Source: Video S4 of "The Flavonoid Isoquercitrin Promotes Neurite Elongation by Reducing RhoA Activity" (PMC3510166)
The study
The authors culture NG108-15 cells, a mouse neuroblastoma/rat glioma hybrid line, and test what the plant flavonoid isoquercitrin does to cell shape, neurites (long thin cell processes) and signalling by the small GTPase RhoA. Drugs acting on the Rho pathway are used alone or together with isoquercitrin.

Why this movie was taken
It is the condition with 10 µM Y-27632, an inhibitor of Rho kinase (ROCK, which acts downstream of RhoA), without isoquercitrin. Companion movies show control cells, isoquercitrin alone, and both drugs together. Cells were seeded on a laminin-coated surface in medium with 10% serum, and the drug was added about one hour after seeding. Single panel, greyscale transmitted-light view from a Cell-IQ live imaging system; no fluorescent marker. The printed clock runs from 0 h to 48 h 30 min; the caption says imaging began one hour after seeding. One imaging cycle took at most 12 min; many frames in the file are repeats. No scale bar is visible in the frames supplied.

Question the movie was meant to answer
How do the shape, processes and number of the cells behave over about 48 h in the presence of the Rho kinase inhibitor?

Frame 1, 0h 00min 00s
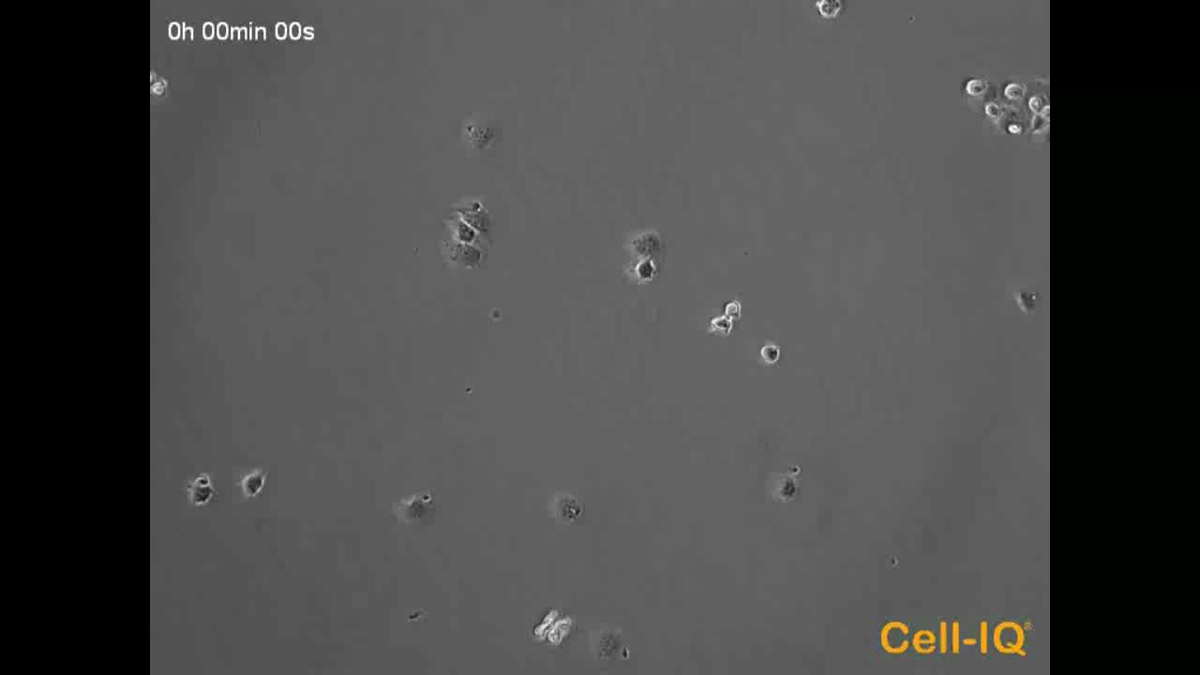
NG108-15 cells are neuron-like hybrids that divide in serum and can put out neurites, and here they are settling on laminin, which their integrins grip. From other work, their shape depends on a balance. Rac- and Cdc42-driven actin assembly pushes the edge outward, while RhoA, acting through ROCK, keeps myosin II phosphorylated and the cortex contracted, and lysophosphatidic acid in serum typically feeds that contractile arm. Y-27632 blocks ROCK's kinase activity, so the experiment asks whether cells freed of much of this tension extend and keep processes, and whether they still multiply, since ROCK also contributes to cytokinesis.

About an hour after seeding, the population is caught midway through attachment. Some cells are still rounded and thick, with the bright phase-like rims seen in the crowded group at the field's edge and in the small cluster and single cell near mid-field. Others have already flattened into thin, low-contrast discs around a granular centre, so adhesion and lamellar spreading are under way. No cell has a long neurite, and the cells are sparse, single or in small groups, with ample free laminin. Because the drug went in at about this time, the spreading is probably mostly laminin adhesion; this frame serves as a near-baseline and cannot isolate a ROCK effect.

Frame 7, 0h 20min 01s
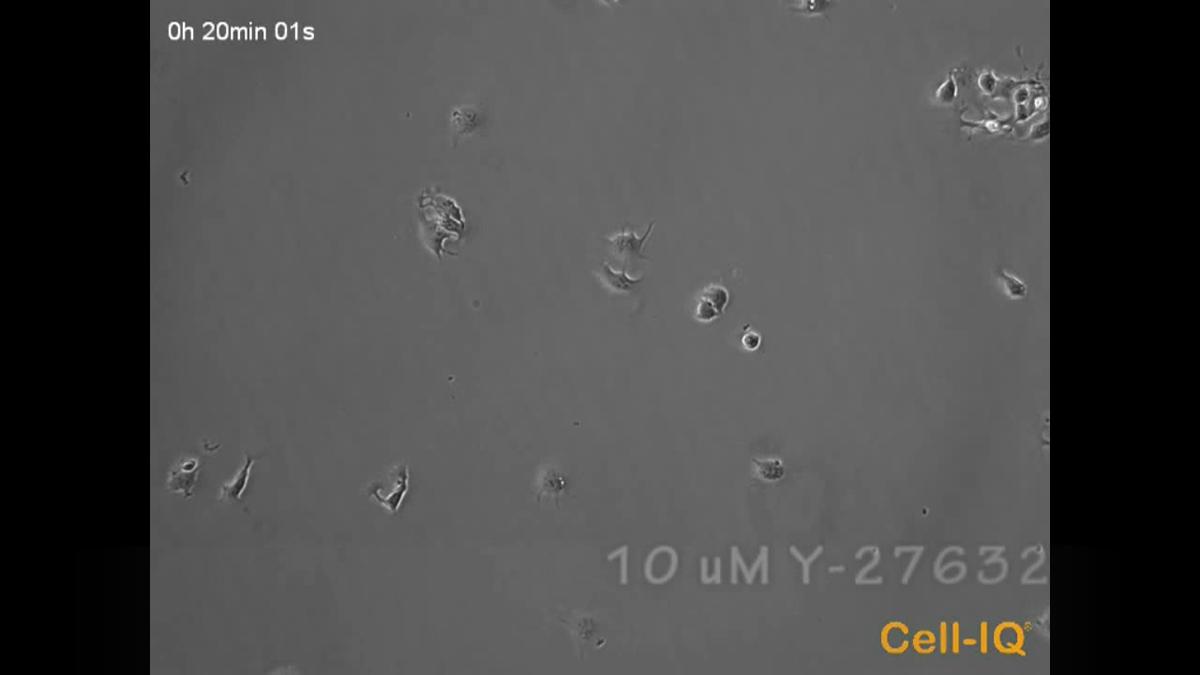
The cells trade smooth, radial spreading for angular shapes with short processes, as expected if ROCK inhibition has begun to act. At 10 minutes most flattened cells were still discs, but one had already bowed into a crescent with two pointed horns. By 20 minutes another is a narrow spindle, the crescent keeps its arms, and the pair near mid-field has concave edges and a thin spike. Short projections also emerge from the crowded group. From other work, Y-27632 lowers myosin light-chain phosphorylation and loosens actin bundles within minutes. Here the margin has probably lost even support and sunk in between remaining laminin adhesions, while Rac/Cdc42-driven protrusion continues at a few points. Some arms may therefore be left by retraction rather than newly grown.

The change reaches single cells at different times, the first within 10 minutes, so the drug could have been acting almost from the start; ordinary spreading could contribute. One cell remains round, while the neighbouring doublet flattens together, so responses vary with attachment state. A loose clump disappeared by 10 minutes, probably detached rather than dead.

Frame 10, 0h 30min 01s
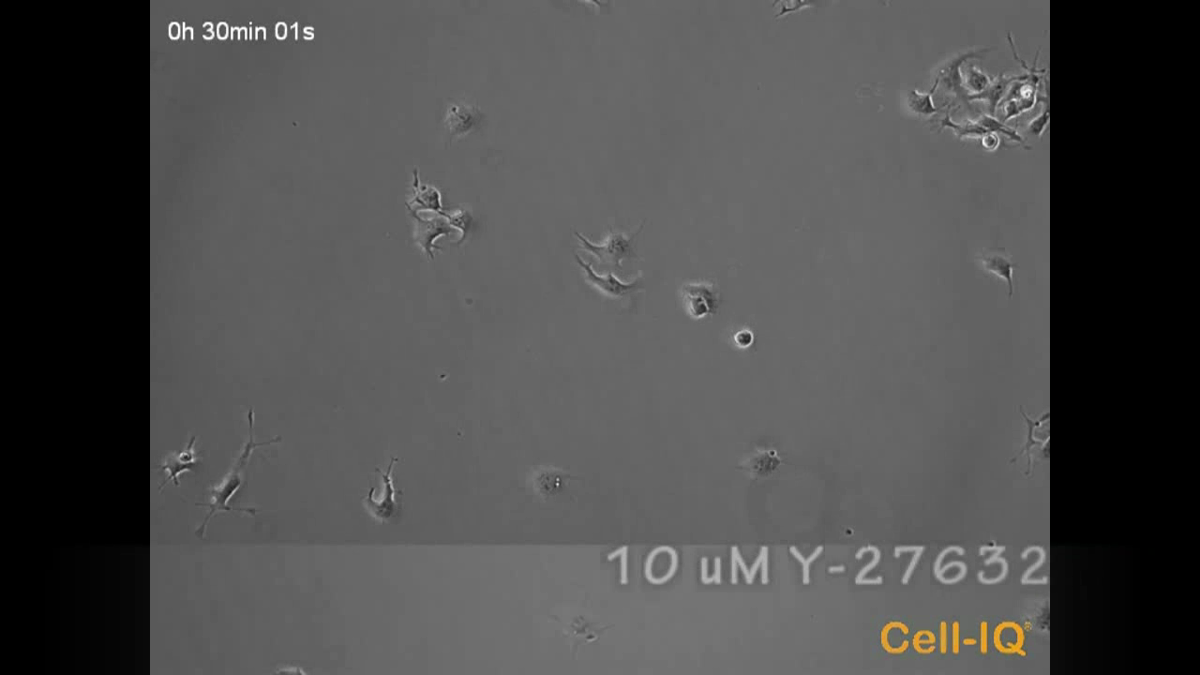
Process formation now includes true outgrowth, not just margins sinking between adhesions. The narrow spindle has more than doubled its length in 10 minutes while its body has barely moved. Both ends reach well beyond the old outline and fork into thin arms, so retraction or a trailing tail cannot explain them. This refines the earlier suggestion: retraction may shape some arms, but not these. Such speed points to Rac/Cdc42-driven actin assembly gripping fresh laminin while low myosin tension offers little resistance. Microtubules probably follow to stabilise arms that last.

The neighbouring cell instead draws its flat margin in and becomes a small star, so retraction still operates locally, and ROCK inhibition need not abolish all contractility. The crowded group fans out with new spikes, and the doublet gains a thin skirt around one still-thick cell. Two disc-like cells mostly stay flat with only fine spikes, and the lone round cell remains unspread, so the response is uneven.

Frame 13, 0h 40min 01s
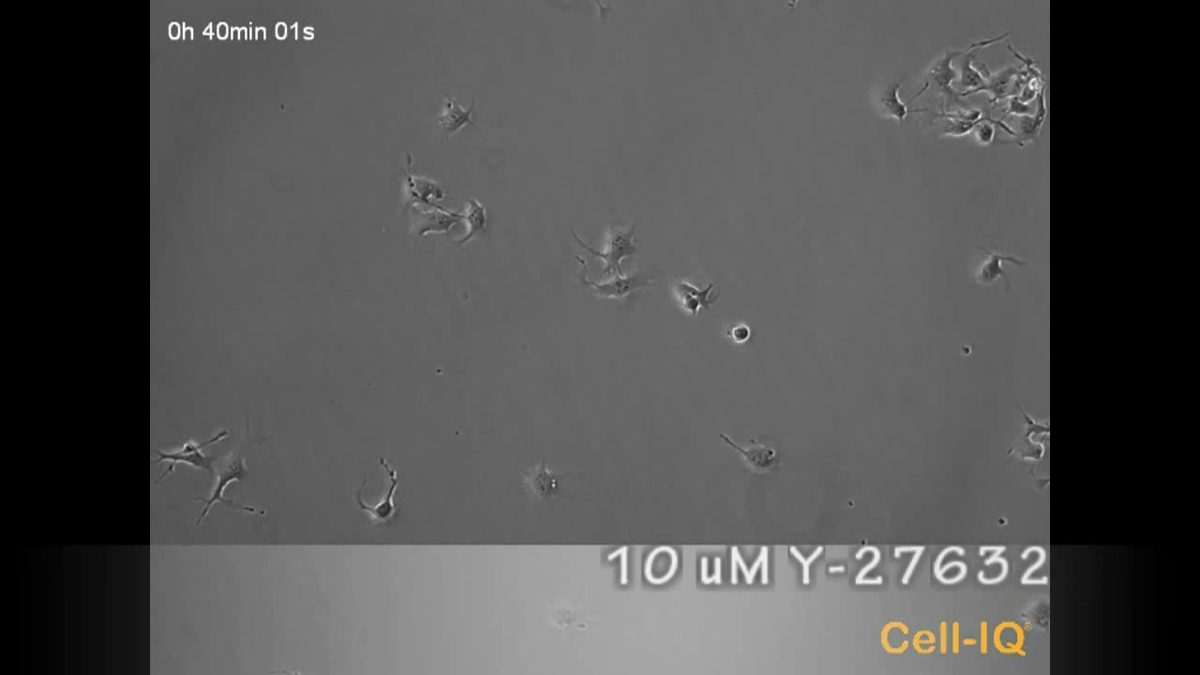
Process growth is now spreading to later-responding cells, but many of the new arms are provisional. One of the two disc-like cells breaks symmetry within 10 minutes, sending out a single straight process more than a cell body long, while the other keeps a flat skirt with fine spikes. Protrusive activity has probably become concentrated at one site there; lower myosin tension would make such a site easier to extend.

The long spindle loses most of its upper arm, leaving a faint thread, as its body broadens and its lower fork persists. That arm was evidently not yet stabilised, perhaps because microtubules or firm laminin adhesions were lacking. Its star-shaped neighbour meanwhile extends long arms, and a cell near the far edge swaps a downward tail for a sideways process. Residual contractility or simple adhesion loss could drive the withdrawals.

The doublet's skirt resolves into pointed arms, and the crowded group loosens as one cell moves outward. The lone round cell still has not spread.

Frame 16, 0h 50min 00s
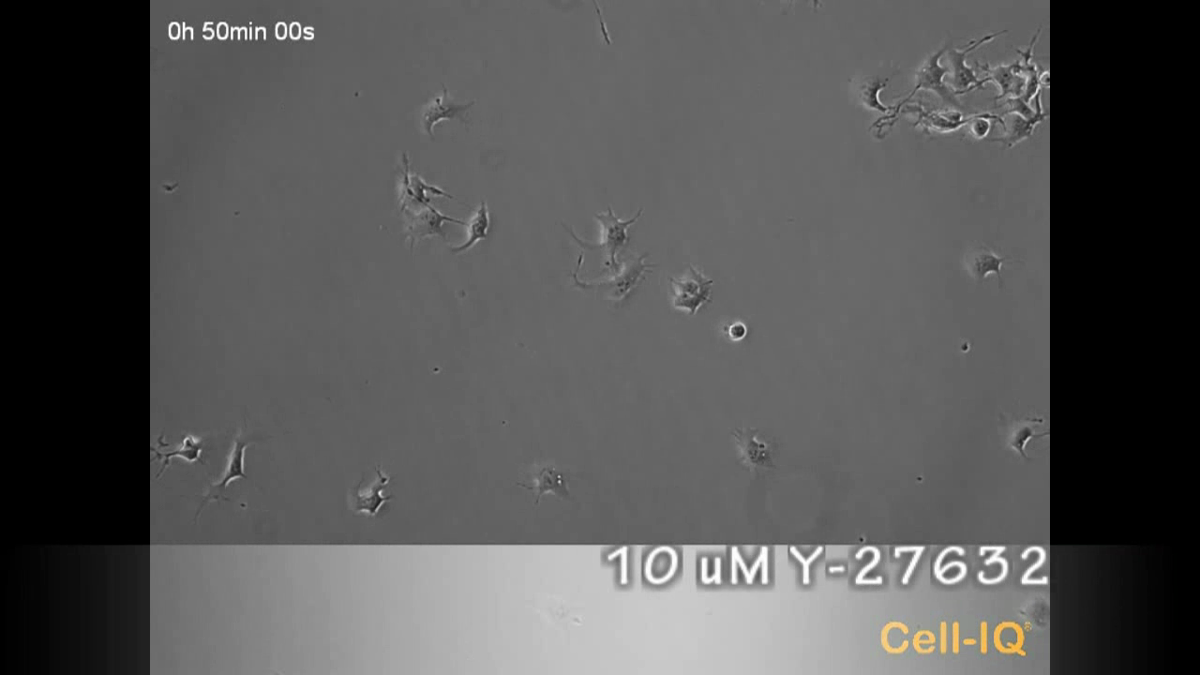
Processes are turning over faster than they are being consolidated, and several cells have lost their polarity. The disc-like cell that had sent out a single straight arm has withdrawn it within 10 minutes and returned to a flat skirt with fine spikes, so its apparent symmetry break was a transient protrusion, not commitment to a neurite. The cell with two long curved arms has pulled them back into a compact body, and the cell near the far edge has lost its sideways process. Withdrawal this quick suggests weak adhesion or missing microtubule support, with some contractility probably surviving ROCK inhibition, perhaps through other myosin kinases.

Spreading continues elsewhere. The doublet's thick cell has flattened into a spiky sheet, and the remaining disc now shows concave edges and pointed arms. The lower cell of the mid-field pair keeps a long curved process, and the crowded group extends branched arms toward its outlying cell. The lone round cell still has not spread.

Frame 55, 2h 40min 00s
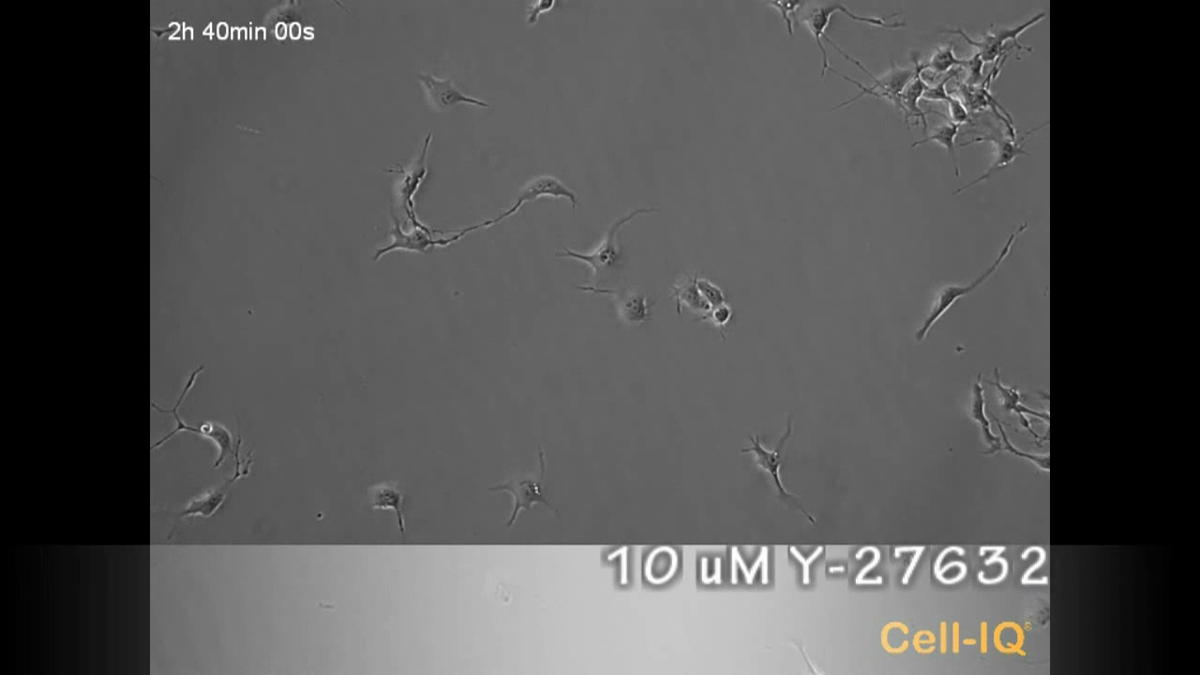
Some processes are now being consolidated, so the polarity lost at 50 minutes was temporary in at least some cells. The small cell near the far edge elongates at 1 h and by about 1 h 10 min carries an arm on one side. It briefly sends a rival from the opposite side at 1 h 30 min, withdraws it within 10 minutes, and extends the first arm until 2 h 40 min, to more than two body lengths. The surviving arm thus seems to have won a competition between two sides. Microtubules have probably entered it, while low myosin tension leaves little force to pull it back.

One cell of the former trio crawls away yet stays joined to its neighbours by a long, beaded strand. Weak rear contraction under ROCK inhibition could leave such a tail, though a neighbour's following neurite is also possible.

Turnover continues elsewhere: the former disc swaps a long arm for one on its opposite side, and another cell shrinks back to a single short arm. The crowded group opens into a branched network. The round cell stayed apart until about 2 h, then joined the doublet but remains compact. No division is evident.

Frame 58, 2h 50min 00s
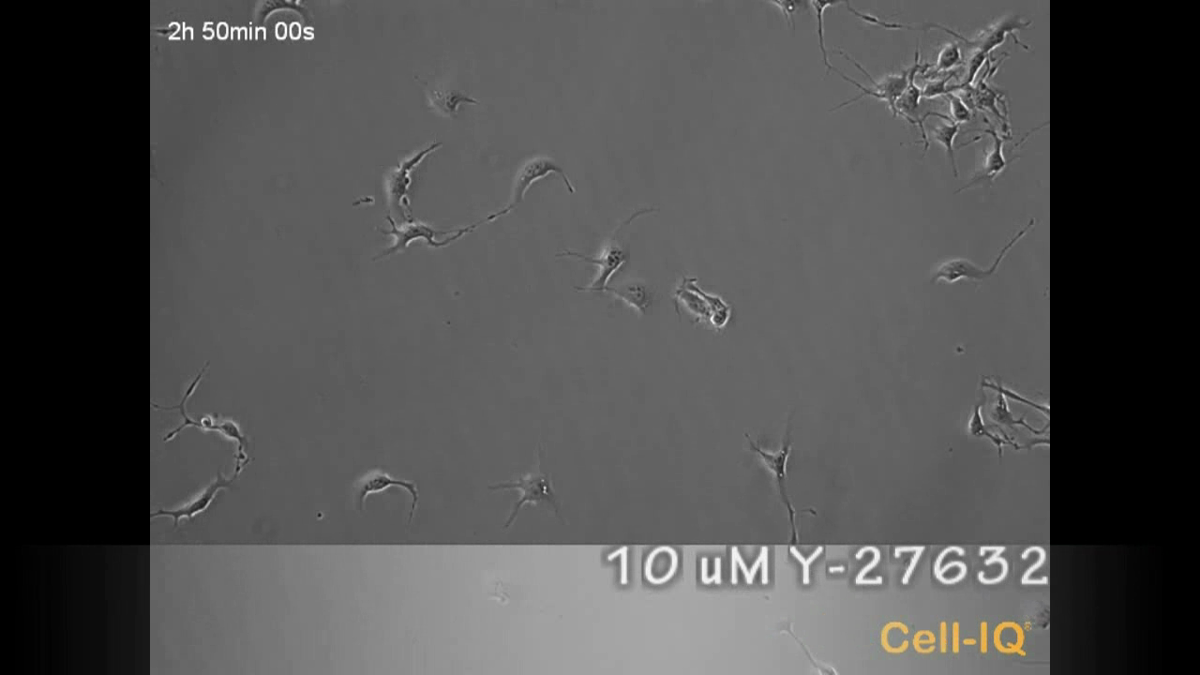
The consolidated process near the far edge now seems to serve as an anchor for movement. The cell withdraws its opposite tail within 10 minutes and its body shifts toward the long arm, whose far end stays out. This strengthens the case for stable adhesion there and shows that cells in Y-27632 can still pull in a rear. The force may come from myosin activated by other kinases, or from elastic recoil once adhesions let go.

The beaded strand from the former trio thins into what look like two tapered processes meeting or nearly meeting, one from each side. A neighbour's neurite probably contributed, so the strand was not simply a trailing tail. The migrated cell also extends a curved arm at its opposite end.

Elsewhere, the cell reduced to one short arm becomes a two-armed crescent. One mid-field cell sends a new arm to its neighbour's process. The once-round cell fits more closely against the doublet, still thick. No division is evident.

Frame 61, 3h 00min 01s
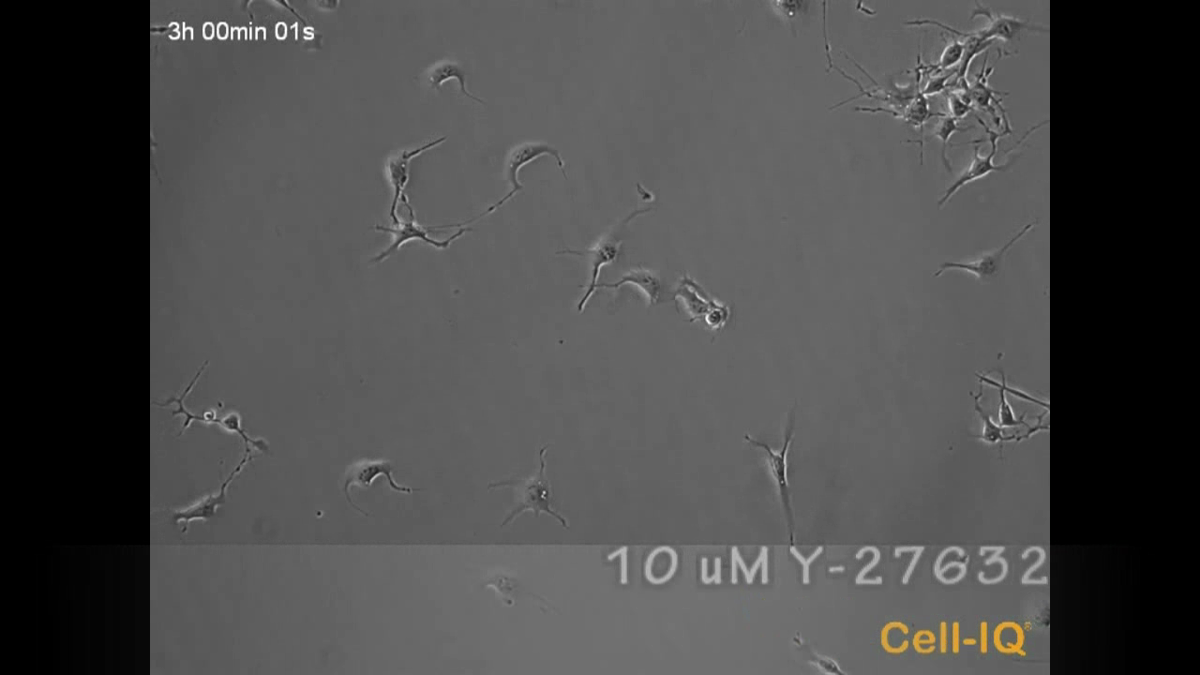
Cells are now coupling protrusion to movement. The cell near the far edge moves its body along its consolidated process while the tip stays put, so the leading arm shortens from the body side and a tapered tail remains at the site it left. This supports the anchor idea, and shows that some "neurites" here are ground the cell has vacated.

Several cells have become crescents. A lone cell and the lower cell of the mid-field pair now have a broad convex margin with arms on the concave side, and the lone cell has shifted toward its convex margin. Actin-driven spreading probably leads there, while weak ROCK-dependent rear contraction lets the flanks linger as processes.

Genuine arm strengthening also occurs: the star-shaped cell hardly moves, yet two faint arms become distinct and knob-tipped, perhaps as microtubules enter. Elsewhere, a long process loses its side branch, and one strand-linked cell withdraws its outer tail. The once-round cell remains thick, with no division evident.

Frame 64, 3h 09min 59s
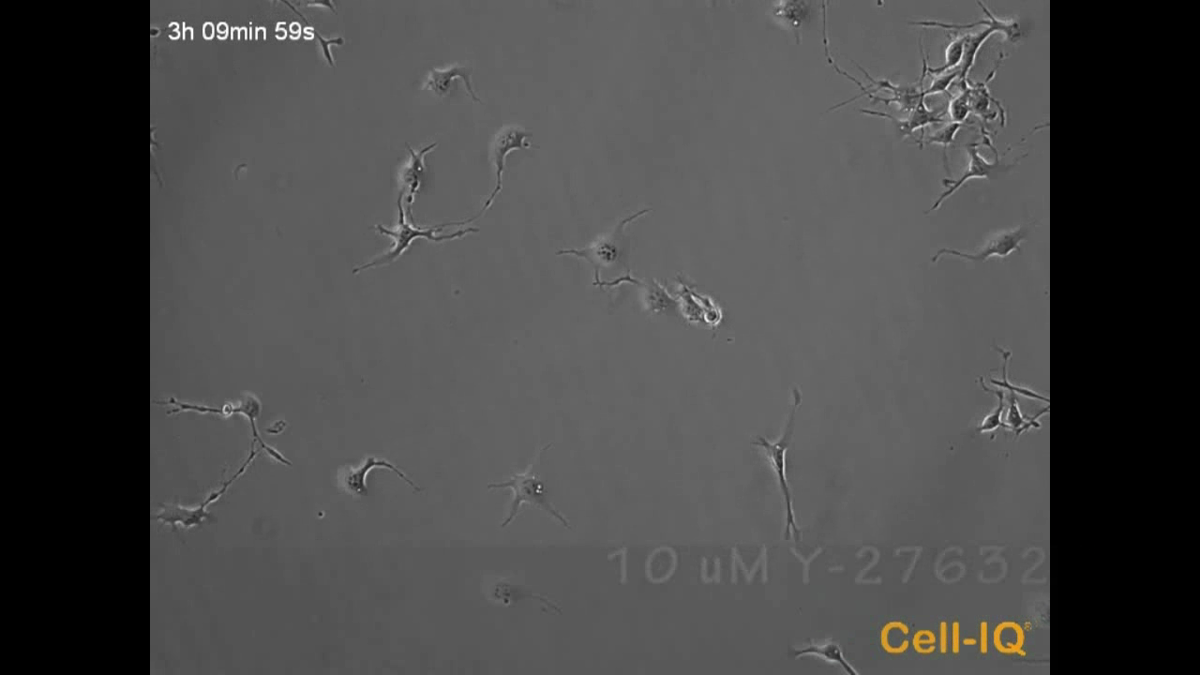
Several cells resolve their crescent or two-armed shapes into a broad front with a single tail, so polarity is now being expressed as crawling. The cell near the far edge completes its sequence: its body moves into the leading arm, which is absorbed into a wider front, while the opposite process lingers as a long tail. The lone crescent drops one flank arm, shifts away from the remaining one and becomes single-tailed, and the cell linked to the former trio also keeps only its linking process. Rac-driven spreading probably advances the front, while low ROCK-dependent tension slows clearance of the rear.

Contacts also change. The lower mid-field cell moves up against the doublet, trailing its process, while its upper partner withdraws a long arm. The spindle's upper arm gains a distinct swollen tip and its lower end forks, consistent with active growth cones.

The star's arms persist but its knobs have faded, weakening my suggestion of arm strengthening there. The once-round cell stays thick, and no division is evident.

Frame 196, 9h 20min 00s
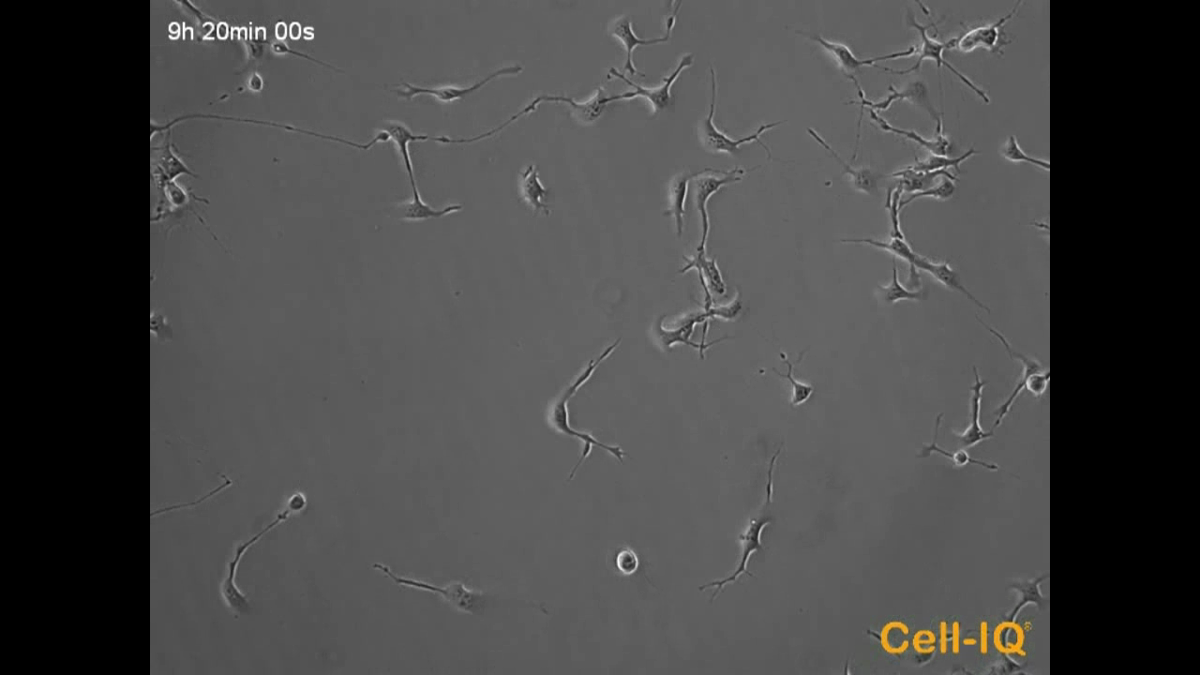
Cells now divide despite ROCK inhibition, alongside continued crawling and neurite growth. The first touching pair appears below the crowded group at about 5 h 10 min. At mid-field, a cell withdraws its arms by 5 h 10 min, stays a smooth sphere for about 40 minutes, becomes two touching spheres at 5 h 50 min, and is replaced by two elongating cells by 6 h 30 min. At least three more cells follow the same course between 7 h 20 min and 9 h. Mitotic rounding, furrowing and respreading therefore all proceed, presumably on residual myosin activity maintained by other kinases; final abscission cannot be judged here. Another cell is now a bare sphere, its outcome still open.

The once-round holdout stays put while the doublet draws away from it, and a thin thread is strung out between them by 5 h 40 min, so this first process is at least partly a stretched link. By 6 h 30 min the small body also puts out an arm of its own on another side, and later carries several. It was a viable late spreader, so a process can form without prior broad flattening.

The crowded group has dispersed into a chain, and very long, thin strands now link distant cells, probably combining neurite growth with slowly cleared tails. Many other cells remain bipolar or branched.

